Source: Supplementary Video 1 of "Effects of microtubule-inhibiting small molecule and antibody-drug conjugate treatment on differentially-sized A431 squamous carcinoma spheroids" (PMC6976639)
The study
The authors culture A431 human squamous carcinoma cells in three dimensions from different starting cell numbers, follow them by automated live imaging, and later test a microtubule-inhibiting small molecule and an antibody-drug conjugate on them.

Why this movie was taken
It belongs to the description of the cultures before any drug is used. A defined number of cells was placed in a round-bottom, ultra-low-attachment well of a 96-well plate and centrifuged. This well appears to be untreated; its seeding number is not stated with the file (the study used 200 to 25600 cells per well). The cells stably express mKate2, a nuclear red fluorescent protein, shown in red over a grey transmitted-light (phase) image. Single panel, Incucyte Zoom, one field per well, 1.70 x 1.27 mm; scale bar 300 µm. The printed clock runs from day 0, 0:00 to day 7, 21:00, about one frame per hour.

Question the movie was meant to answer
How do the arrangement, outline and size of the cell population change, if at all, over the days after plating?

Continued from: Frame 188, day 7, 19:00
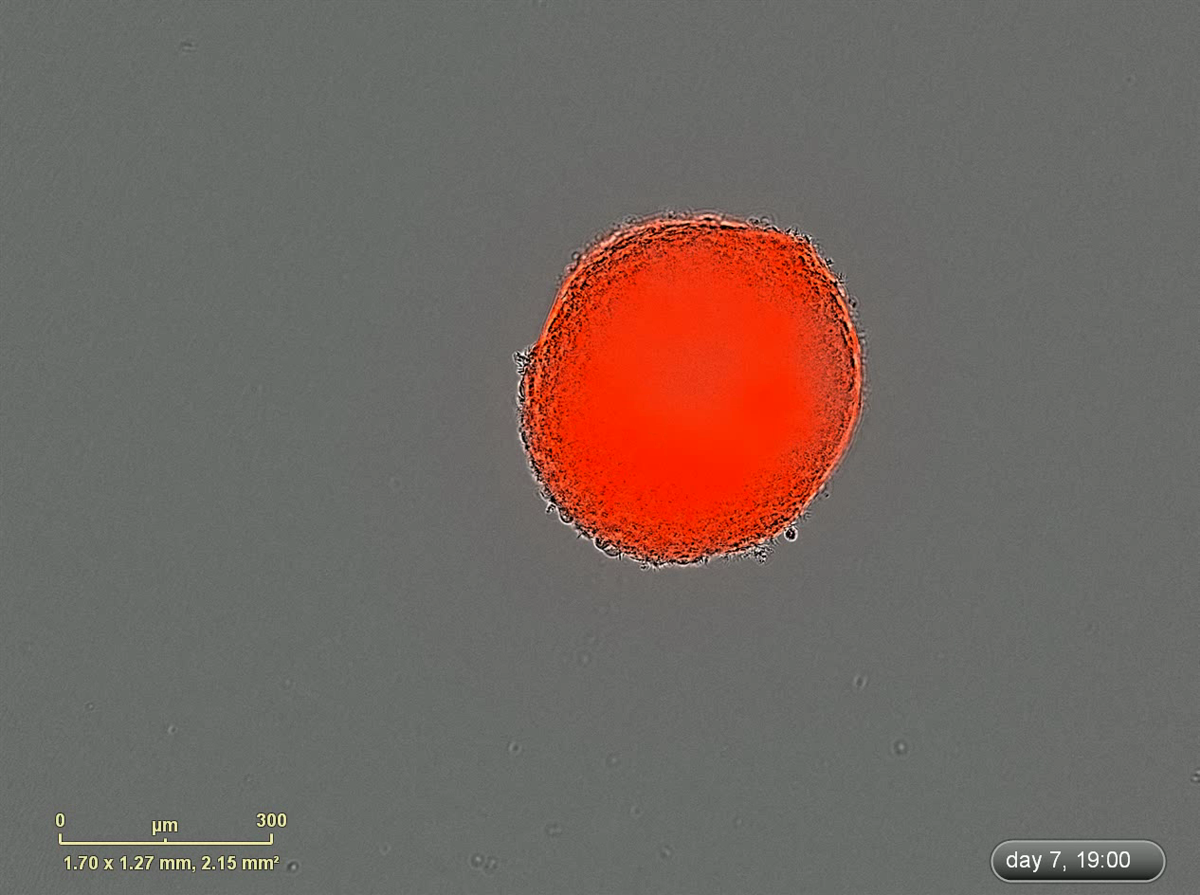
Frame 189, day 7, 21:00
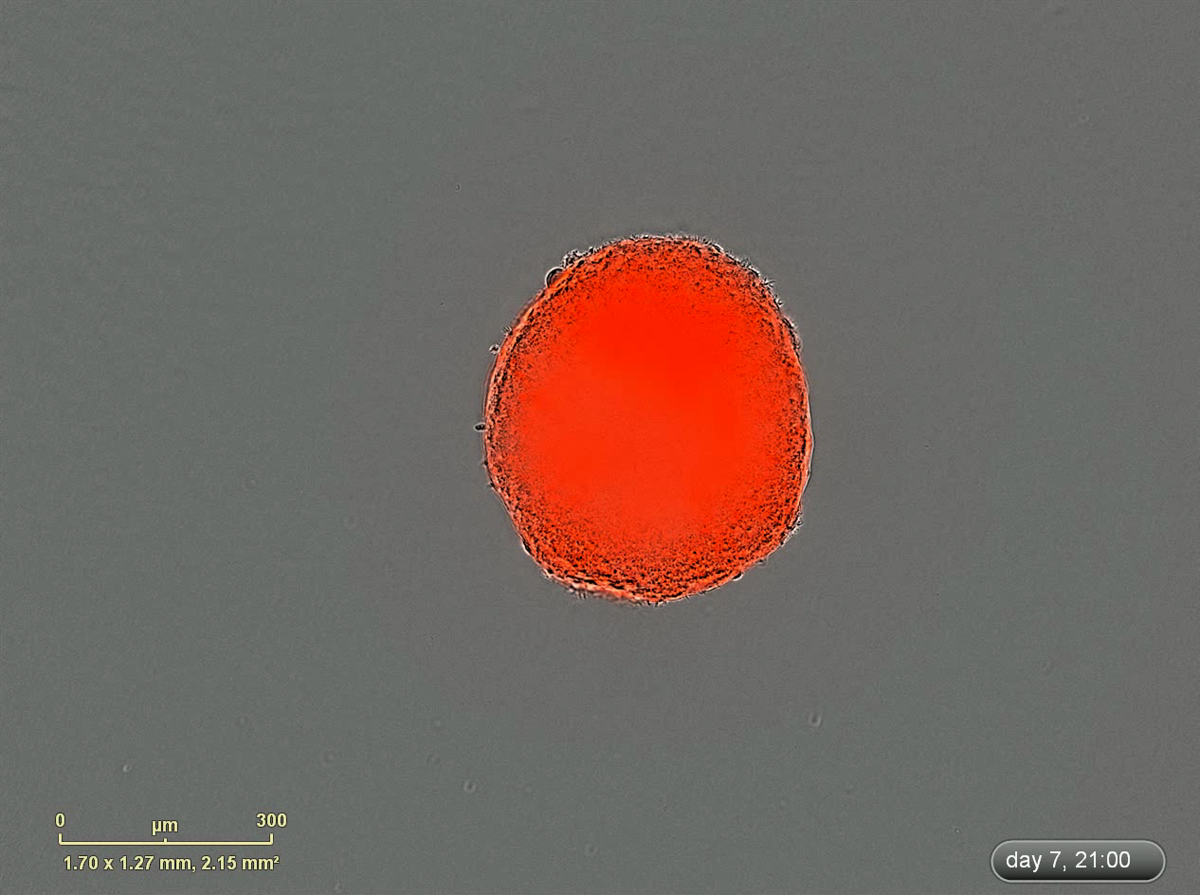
The A431 spheroid has turned as a cohesive body, its largest turn in two hours so far, with no measurable growth. Its studded flank, its smooth flank and its long axis all reappear roughly 140° farther around (by the shorter path), against the direction of the previous hours, so the new orientation is not remodelling. Only the spin of about 100° early on day 1 comes close. Single rim bodies are hard to match, and the dim mKate2 patch is no longer central but lies toward one flank, opposite the brightest tissue. The spheroid has therefore probably also tilted, moving a patch that was seen face-on toward the side; if so, the dim zone may lie off-centre, perhaps near the underside, rather than fill a neat core.

The spheroid's apparent move of about 75–80 µm is almost entirely a shift of the field, since background specks on the plate move equally. The 20:00 view is missing, and a second well of the same study shows its spheroid displaced at the same clock time. A disturbed plate therefore probably spun the loosely held spheroid, so crawling is not needed for this turn.

Mean diameter stays near 485–490 µm. Over the week, scattered A431 cells compacted within hours, then enlarged as one closed spheroid, probably by division outpacing loss. Whether the dimmer zone is resting, dying or only poorly seen remains unresolved.

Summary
Untreated A431 cells, denied a surface to grip, built a cohesive tissue from cell–cell contacts and then grew as one body. At day 0, 0:00 they were separate spheres in loose patches, which merged into a lacy raft by 1:00, probably carried passively. Within about four hours the raft had tightened to roughly 105 by 130 µm. Its speed suggests cadherin adhesion reinforced by actomyosin tension, though neither was labelled. Late arrivals still came in: a distant cell became a doublet, probably by dividing, slid toward the spheroid at 14:00 and was gone by 15:00, probably joined. By day 1, 1:00 the spheroid had a smooth, continuous rim and was about 147 µm wide.

It then widened to about 237 µm at day 3, 285 µm at day 4, 380 µm at day 6 and 485–490 µm at day 7, 21:00. Division probably outpaced loss. If depth scaled with width, volume doubled daily until day 3, rose 1.7-fold the next day, and about 1.5-fold per day from day 5. From day 1 the spheroid turned in bouts, in both directions, without breaking up; by day 4 it was a blunt-cornered polygon. mKate2 filled the disc at first, became uneven from day 6, 17:00, and weakened in the middle on day 7.

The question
The arrangement changes from scattered round cells (day 0, 0:00) to one closed spheroid within hours. The outline goes from lacy to lumpy, then smooth and nearly round (days 1–3), and later polygonal to oval (day 4 onward; day 7, 21:00). Size first falls during compaction, then rises about 3.3-fold in diameter from day 1 to day 7.

The movie answers this clearly for arrangement and projected size, and partly for outline, because rotation and probable tilts change the profile. Blurred frames such as day 4, 17:00 cannot be used. Depth, true volume, cell number and core viability remain unanswered, and one well cannot show variability or the effect of seeding number.

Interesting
Diameter rose by a roughly steady 40–60 µm per day, rather than exponentially. This could mean that growth becomes confined to an outer shell as diffusion limits the interior; A431 spheroids about 460 µm across in other work held roughly a third quiescent cells [PMC2002214]. Confidence is high for the pattern, low for the cause; flattening is an alternative. EdU, Ki-67 and hypoxia staining in sections, with depth measured by light-sheet imaging, would test it.

The mKate2 pattern developed a dim zone that turned with the tissue, was central by day 7, 19:00, and moved off-centre after the last turn. It may mark cells losing label in an undersupplied region, which a much more densely seeded culture from the same study shows more strongly. Confidence is moderate that the zone is real, low for its cause and depth, since light loss and viewing angle also matter. Viability dyes and sections would test it.

The spheroid spun from day 1 onward, including about 200° one way on day 1 and about 240° the other way on day 2, reversed repeatedly, and turned roughly 140° as the field shifted (day 7, 19:00–21:00). This suggests weak attachment to the well and a solid-like tissue. I am confident about rotation, fairly confident that disturbance drove the last turn, but unsure about earlier turns. Imaging a still plate with and without myosin inhibition would separate flow from crawling; micropipette aspiration would measure stiffness.

Small bodies accumulated on the rim, mostly late. They could be extruded dying cells or captured debris; confidence is low. Caspase-3/7 and membrane-integrity dyes, plus mosaic labelling, would distinguish them.

